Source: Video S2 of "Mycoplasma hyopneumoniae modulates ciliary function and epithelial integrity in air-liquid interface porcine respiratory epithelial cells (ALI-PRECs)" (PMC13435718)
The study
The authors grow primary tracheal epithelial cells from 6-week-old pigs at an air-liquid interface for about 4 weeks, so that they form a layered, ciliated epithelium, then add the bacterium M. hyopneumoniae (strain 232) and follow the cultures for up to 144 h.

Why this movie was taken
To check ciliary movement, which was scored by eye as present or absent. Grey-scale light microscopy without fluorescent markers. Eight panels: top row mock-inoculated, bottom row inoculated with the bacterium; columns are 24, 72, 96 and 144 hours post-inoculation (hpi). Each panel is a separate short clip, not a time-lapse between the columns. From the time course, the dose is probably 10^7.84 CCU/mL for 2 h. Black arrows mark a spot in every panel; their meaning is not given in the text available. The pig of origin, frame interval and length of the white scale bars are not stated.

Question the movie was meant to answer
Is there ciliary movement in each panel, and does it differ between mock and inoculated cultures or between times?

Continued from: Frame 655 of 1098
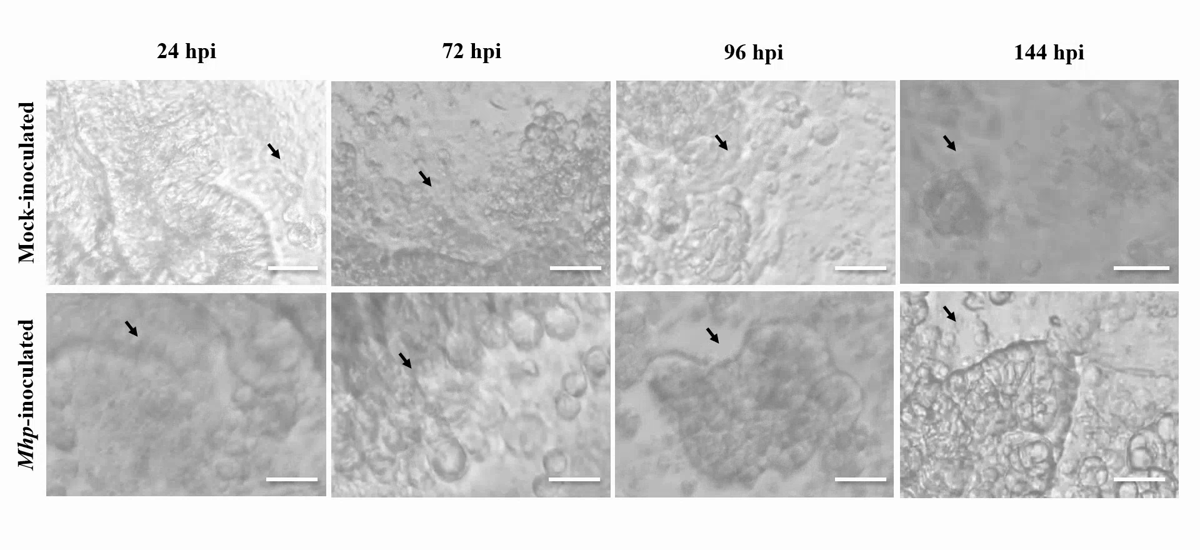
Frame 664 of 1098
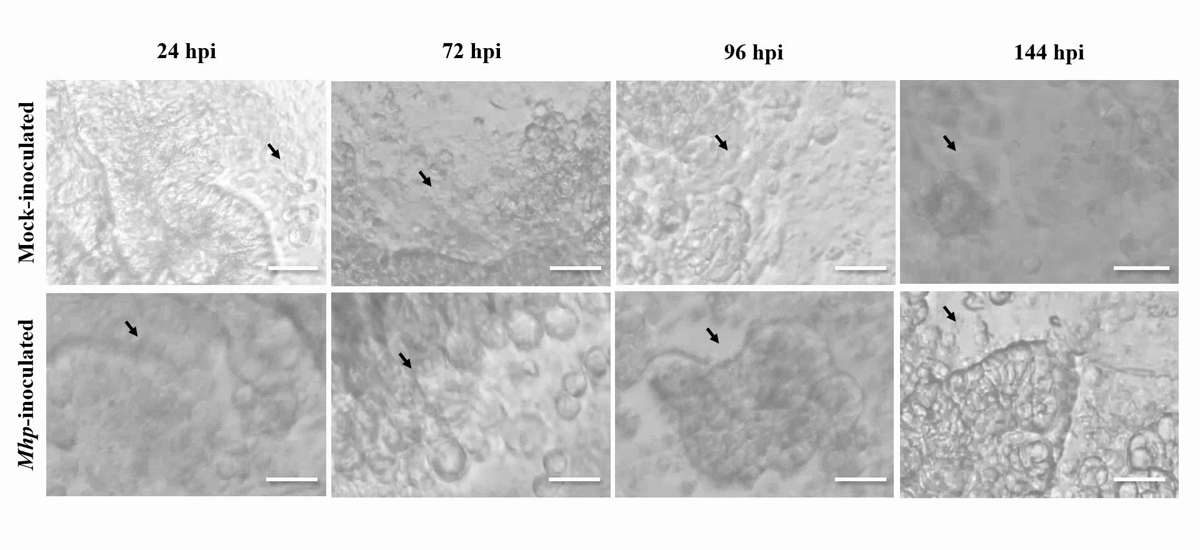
The mock cultures show no credible new movement here. The loose cells at 24 and 72 h are rearranged in the same single step, after almost no change, while the epithelium beneath stays anchored. At 24 h, a rounded cell is suddenly back beside the curved border, as near frames 147 and 351; at 72 h, the surface around the arrow is smoothed and the rounded cells are redistributed, as near frame 130. Both clips have therefore restarted together, and neither change reports ciliary flow or its loss. What the jumps do show is that loose cells had moved during each clip, because the end differs from the beginning.

The 144 h mock clump changes sharpness at the same step while staying in place. Separate cultures would not act together, so a refresh of the whole video coincides with these restarts.

The inoculated cells at 72, 96 and 144 h hold position, but this interval is too short to show whether they beat.

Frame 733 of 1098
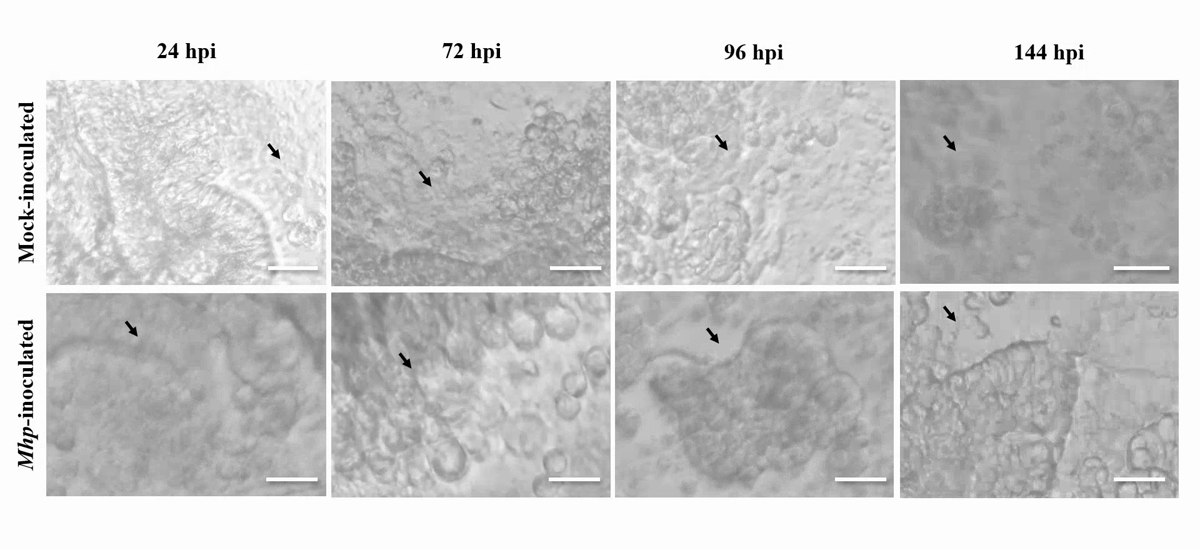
The 144 h mock culture gives firmer evidence of local flow, as driving cilia would produce. A small dark body travels toward the turning clump, quickly at first and then more slowly, and spreads into two or more lobes, while a pale rounded cell below it barely moves. That difference rules out stage drift, though an eddy remains possible. The clump itself turns counterclockwise by about 35 degrees and shows more rounded cell outlines.

The inoculated 24 h culture is not still either. Dark rounded patches appear within a small pocket and shift slightly, while the surrounding tissue holds its place. Cells or debris stirred in a cleft would look like this, whether by cilia or by drift.

The 144 h inoculated epithelium keeps its border and columnar row in place, then loses contrast abruptly at the end, probably at a clip restart and not from cell damage. Across it, the oval body near the arrow goes from nearly upright to tilted and farther from the tissue, as near frame 315. Its turning is therefore one replayed movement.

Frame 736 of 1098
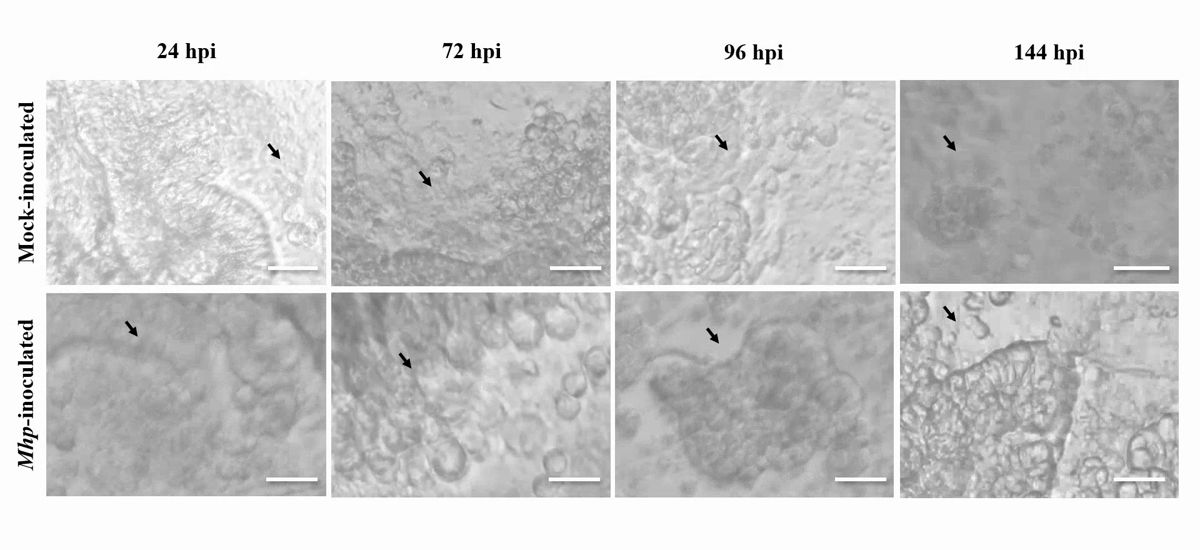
The 144 h inoculated epithelium shows no new movement. It regains its contrast within two or three frames, and its border, columnar row and neighbouring rounded cells come back in place. That confirms the fading at frame 733 was a brief clip or exposure effect, not cell damage. The elongated cells still stand side by side with clear lateral borders, so this stretch has kept columnar organisation at 144 h. Any loss of beating here would therefore not need wholesale loss of the cell layer. In other work, M. hyopneumoniae acts mainly at the cilia, but cilia are not resolved on this border.

The small body near the arrow keeps the curved shape and position it took at frame 733 now that the view is sharp. Its change was therefore not produced by the fading, which supports slight turning or shifting during the clip, by weak flow or on a loose tether. The other cultures hardly change, as expected over three frames.

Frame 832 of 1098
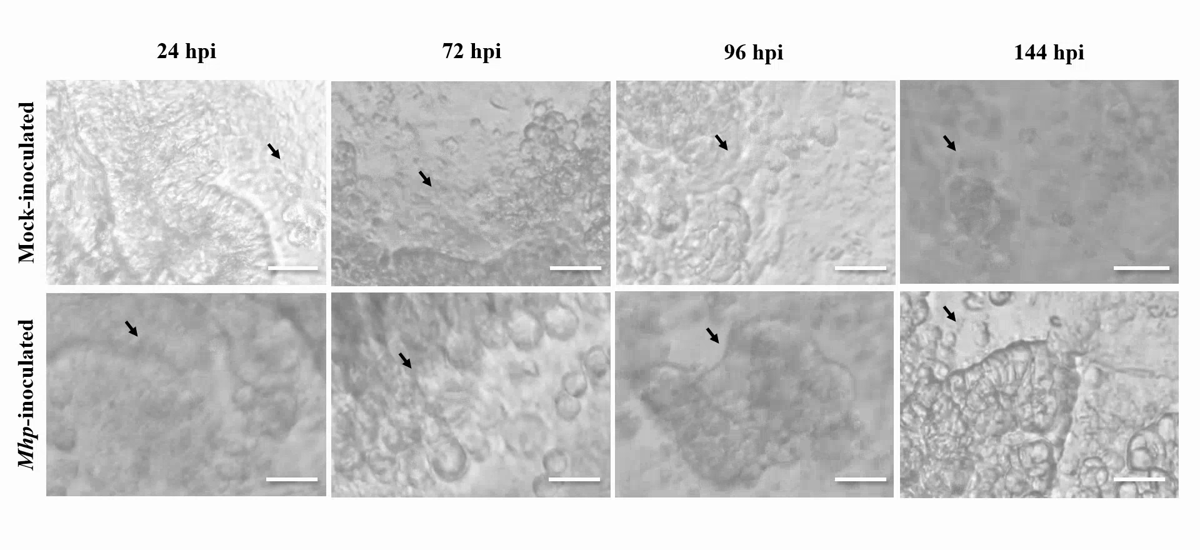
The inoculated 96 h piece holds its position for most of this interval, then drops its flap, shifts the opposite lobe toward the arrow and blurs at the end. The same jump occurred at frame 361, about 470 frames earlier, so a loop is now very likely. The slow tilt described at frame 472 belongs to the early part of the clip and then stops. A piece that settles like this fits relaxation or brief drift better than sustained pushing by its own cilia, although a tether could hold it against weak beating.

The 144 h mock clump keeps turning counterclockwise, by about 80 degrees: it narrows, stands upright as it shifts slightly sideways, then shows a broad, lobed face again. Ciliary strokes would probably do this, but an eddy remains possible.

The oval body beside the inoculated 144 h epithelium turns clockwise from tilted to nearly upright in the first 50 or so frames and then stops, while the tissue stays fixed. It thus turns within the clip, by weak flow or on a tether. The 72 h inoculated cells hold position while their small patch flickers.

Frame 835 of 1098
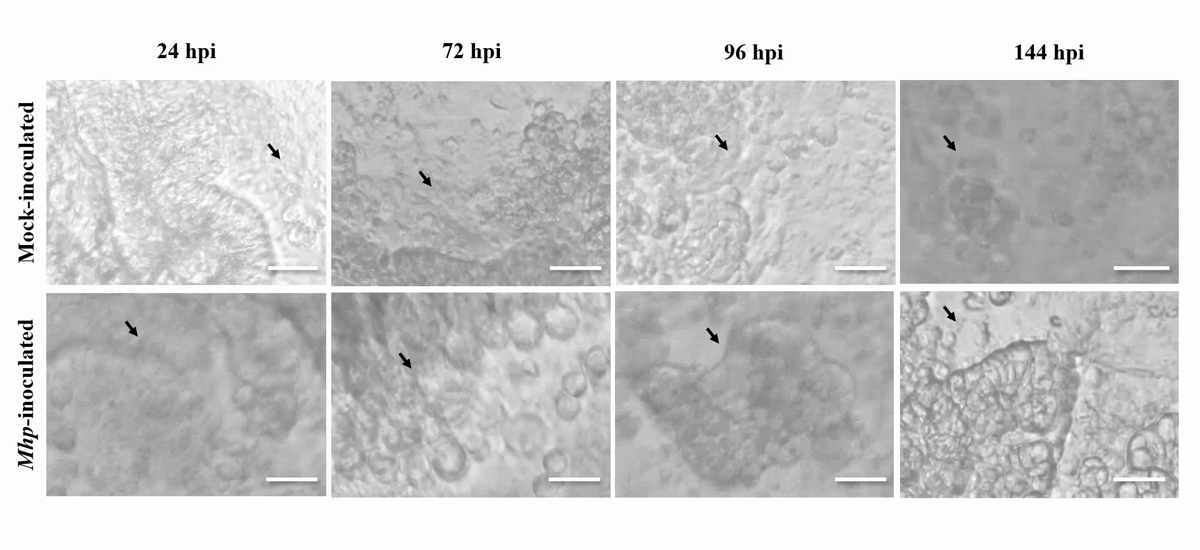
The inoculated 96 h piece shows no new movement: it stays in the dropped-flap, raised-lobe position it took at frame 832, with its rounded outer border perhaps slightly clearer. It neither springs back nor keeps tilting, so the jump fits a clip restart, as at frame 361, better than a twitch or a push from its cilia. Because the slow tilt came after the restart last time, this early stretch is too short to show whether it recurs.

Elsewhere, the 144 h inoculated epithelium keeps its columnar row, and the small body near the arrow holds its straightened shape. The loose cell group at 96 h mock and the 144 h mock clump also hardly change, although both moved over longer intervals. Stillness over three frames therefore says nothing about cilia stopping in either mock or inoculated cultures.

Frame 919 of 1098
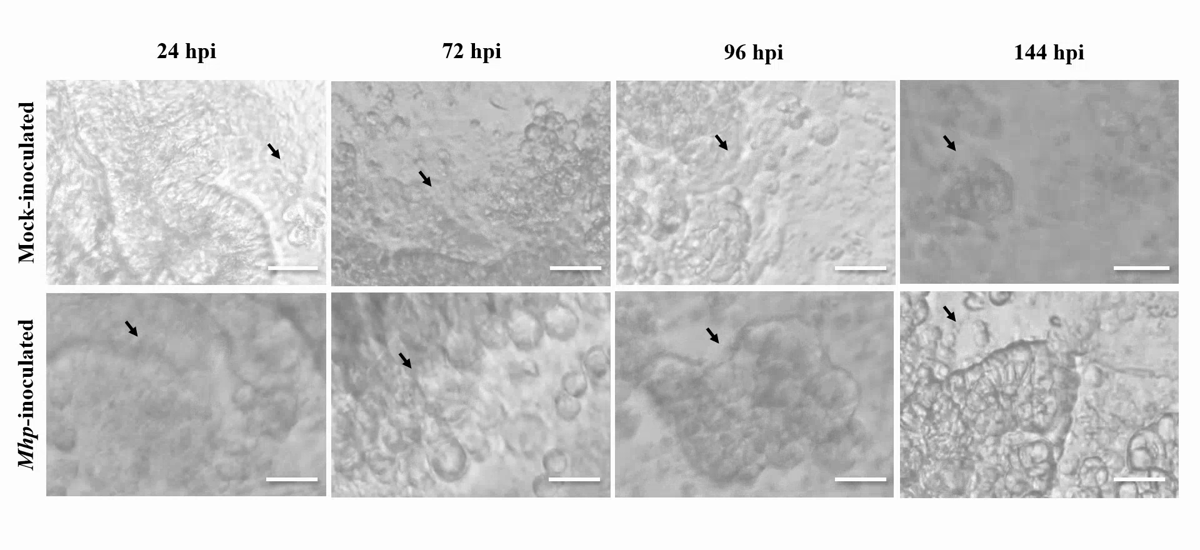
The 96 h mock cluster makes another counterclockwise pass, by roughly a quarter turn. Its cells start beside the large rounded cell and swing away from it until that cell stands alone in its original place. The cluster has done this in every loop, about 136 frames apart, so this is one replayed event; its own cilia, cilia beneath it or an eddy could drive it.

The 144 h mock clump turns slowly the same way and holds a broad, lobed face. Late on, it jumps toward the marked spot as the body below it vanishes. The same step came about 500 frames earlier, so this is a clip restart and not ciliary travel.

The inoculated 96 h piece lifts its flap again, and the opposite lobe slides back from the arrow while the lower border holds still, repeating the movement seen up to frame 472. It is one modest deformation, from relaxation, flow or weak ciliary pushing. At 144 h, the inoculated tissue and the upright body beside it stay in place. At 72 h the cells are still, but the small patch flickers.

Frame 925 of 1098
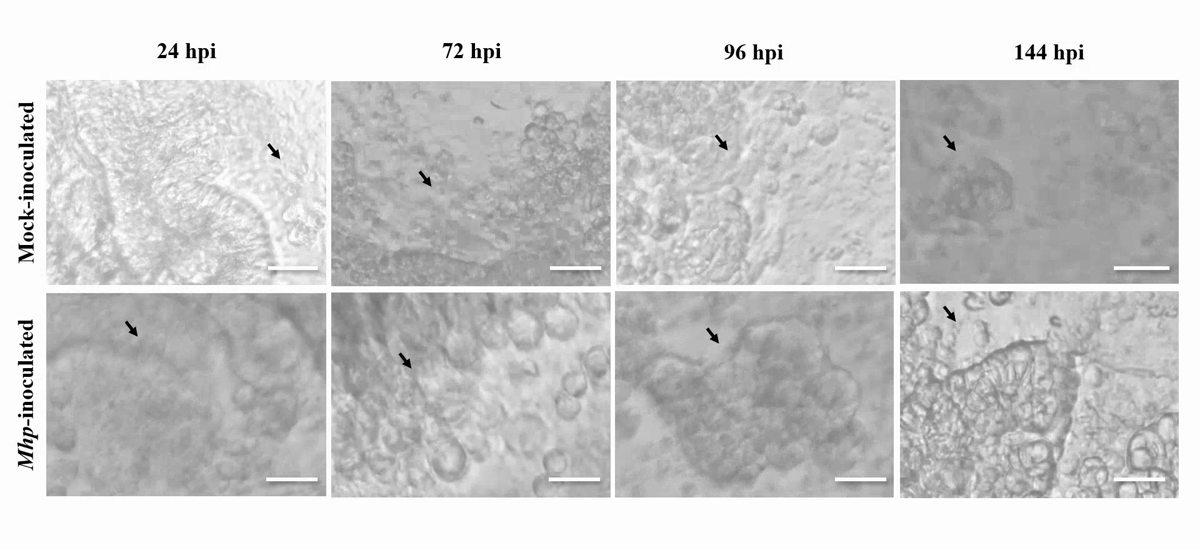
The 72 h mock surface does not show a true burst of movement here. In one frame step most loose cells over the epithelium disappear and the fine texture is smoothed, then short streaks build up around the arrow, while the cell cluster, the folded border and two small dark bodies hold place. Cilia could not clear free cells and leave those bodies behind. Similar changes came near frames 130, 393 and 663, at spacings that fit a loop of about 264 frames, so this is a clip restart, with compression adding the smoothing and streaks. What remains is slower: within each loop, loose cells drift around the marked patch over anchored tissue, carried by cilia or bulk flow.

At 96 h mock, the cluster stays on the far side of its turn, clear of the large rounded cell, and changes only slightly. The inoculated cells hold position, too briefly to judge beating.

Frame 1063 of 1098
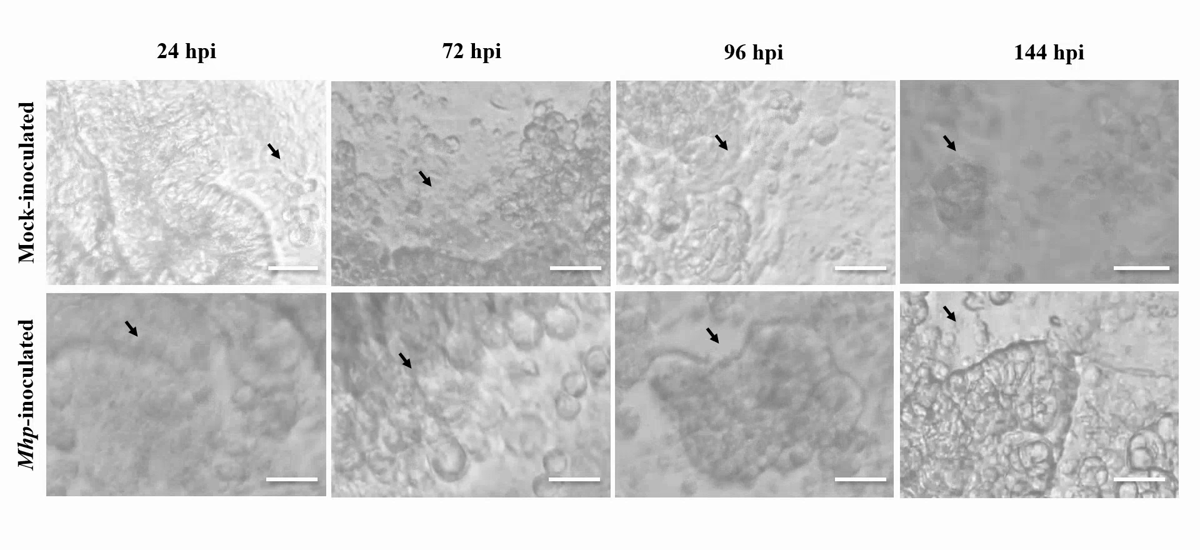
The inoculated 96 h piece changes shape slowly rather than beating visibly. Its flap arches over the notch, the opposite lobe finishes sliding away from the arrow, and the notch opens into a clear curve while the lower edge stays near its original place. The same clearing followed the earlier restart (frame 616), so this is one replayed movement that slows and stops. Relaxation fits best, although flow or weak ciliary pushing is possible and focus may add to the sharper border.

The 144 h mock clump turns counterclockwise by about 60 degrees, from a broad face to a compact, then narrow upright one. Cilia on its outer cells remain the likeliest motor, although an eddy is possible. The 96 h mock cluster completes its pass, jumps back near frame 974 and turns again.

At 24 h mock, the loose cells jump back to their loop-start arrangement at the very end, and the 72 h mock surface sharpens then too, so neither timing is biological. At 72 h inoculated, the cells hold position while the small patch flickers; at 144 h the oval body stays beside fixed tissue.

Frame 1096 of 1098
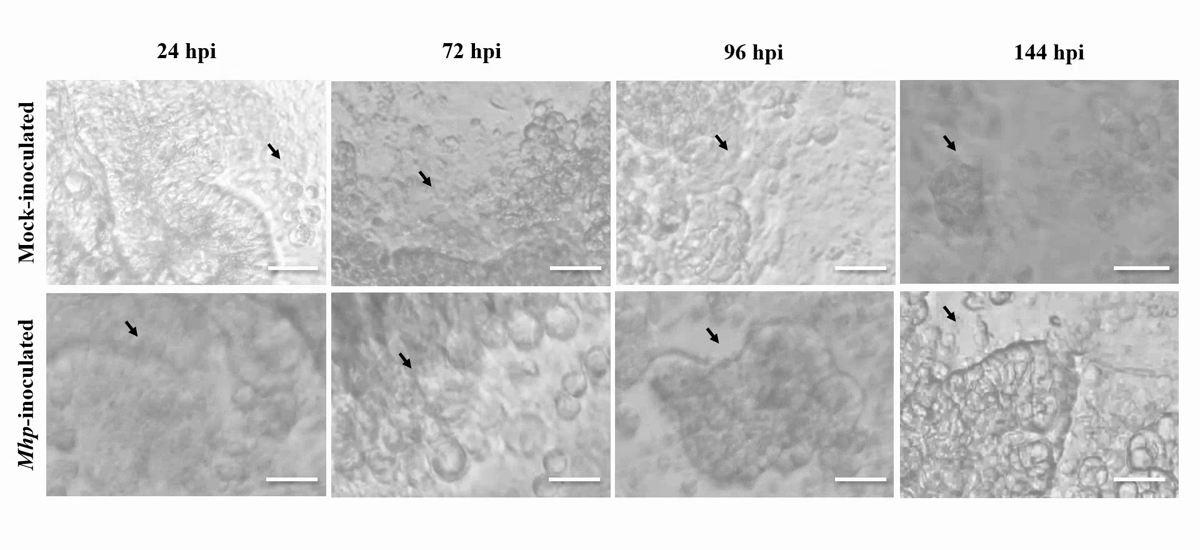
The 24 and 72 h mock surfaces again hold their epithelium in place while loose cells above it shift, as expected if cilia or another current stir the fluid. At 24 h, the jump at the start of the interval is the loop restarting; after it, a rounded cell creeps along the cluster beside the curved border, which keeps its shape. At 72 h, small rounded cells between the arrow and the folded border leave their places. The 144 h mock clump turns a little further; its softening at the end is weak evidence.

The inoculated tissue does not visibly move in this short interval. Over the whole movie, mock cultures show more movement of cells and clusters than inoculated ones, above all at 72 h. Inoculated cultures are not motionless, however: a fixed patch flickers at 72 h, dark patches come and go in pockets at 24 h, and at 96 and 144 h a tissue piece and an oval body move briefly after each restart. Weaker ciliary beating could explain the difference, but so could adhesion or different fields, and cilia are never resolved.

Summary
Pig airway cells clear mucus with motile cilia, bent by dynein and coordinated between cells; from other work, M. hyopneumoniae binds cilia and promotes ciliostasis and loss of cilia (PMC7426424). Neither cilia nor bacteria are resolved here, so loose cells and clusters serve as indirect reporters. Every panel is a short loop (about 102 to 580 frames), and most abrupt jumps are restarts or video refreshes. Within the loops, the mock epithelium stays anchored while loose cells shift at 24 hpi and drift around the marked patch at 72 hpi. At 96 hpi a cell cluster turns counterclockwise by roughly a quarter turn per loop, past a large cell that stays put. At 144 hpi a larger clump turns counterclockwise throughout, by more than 200 degrees per loop.

Inoculated cells at 72 hpi hold position, but one small patch flickers in place through the whole movie. At 24 hpi dark patches come and go in small pockets of steady tissue. At 96 hpi a piece slowly lifts its flap and opens its notch after each restart (361 to about 511, and again from 833), then stops. At 144 hpi the epithelium stays fixed while an oval body beside it turns upright after each restart (315, 733), then stops.

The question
The movie answers this partly. Movement compatible with beating cilia appears in all four mock clips, most convincingly as the sustained turning at 144 and 96 hpi, more weakly at 72 and 24 hpi. Each inoculated clip also contains some movement, but less of it: a flickering patch at 72 hpi, local pockets at 24 hpi, and brief movement that stops at 96 and 144 hpi. At 72 hpi the contrast is sharpest, because the mock surface carries cells and the inoculated surface carries none. Complete ciliary arrest is therefore not shown in any inoculated panel, and direct beating is not shown in any panel. Adhesion, bulk flow or the chosen field could produce the difference, and no time trend can be claimed from single, looping clips.

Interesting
1. The 96 and 144 hpi mock clusters both turn steadily in one direction. They may be ciliated groups rowed by their own cilia, as healthy human nasal spheroids are (PMC5364668). I am sure they turn, less sure of the motor. High-speed imaging with acetylated tubulin staining, and a dynein inhibitor such as ciliobrevin D, would test this against beads tracking bulk flow.

2. At 72 hpi the inoculated patch flickers without moving any cell, and the flicker pattern recurs with that clip's own loop (about 308 frames), so it is unlikely to be only compression noise. Surviving cilia that beat without transporting would look like this, as would a trapped particle; my confidence in cilia is moderate. High-speed imaging of the patch with bead tracking, then staining for cilia and bacteria, would separate these.

3. The 144 hpi inoculated epithelium keeps a row of elongated cells with clear lateral borders (frame 736). Ciliary function might fail before the cell layer does. The row is clear; lost function is a guess. Staining for cilia, junctions and bacteria on the same border, with beat measurements, would test it.

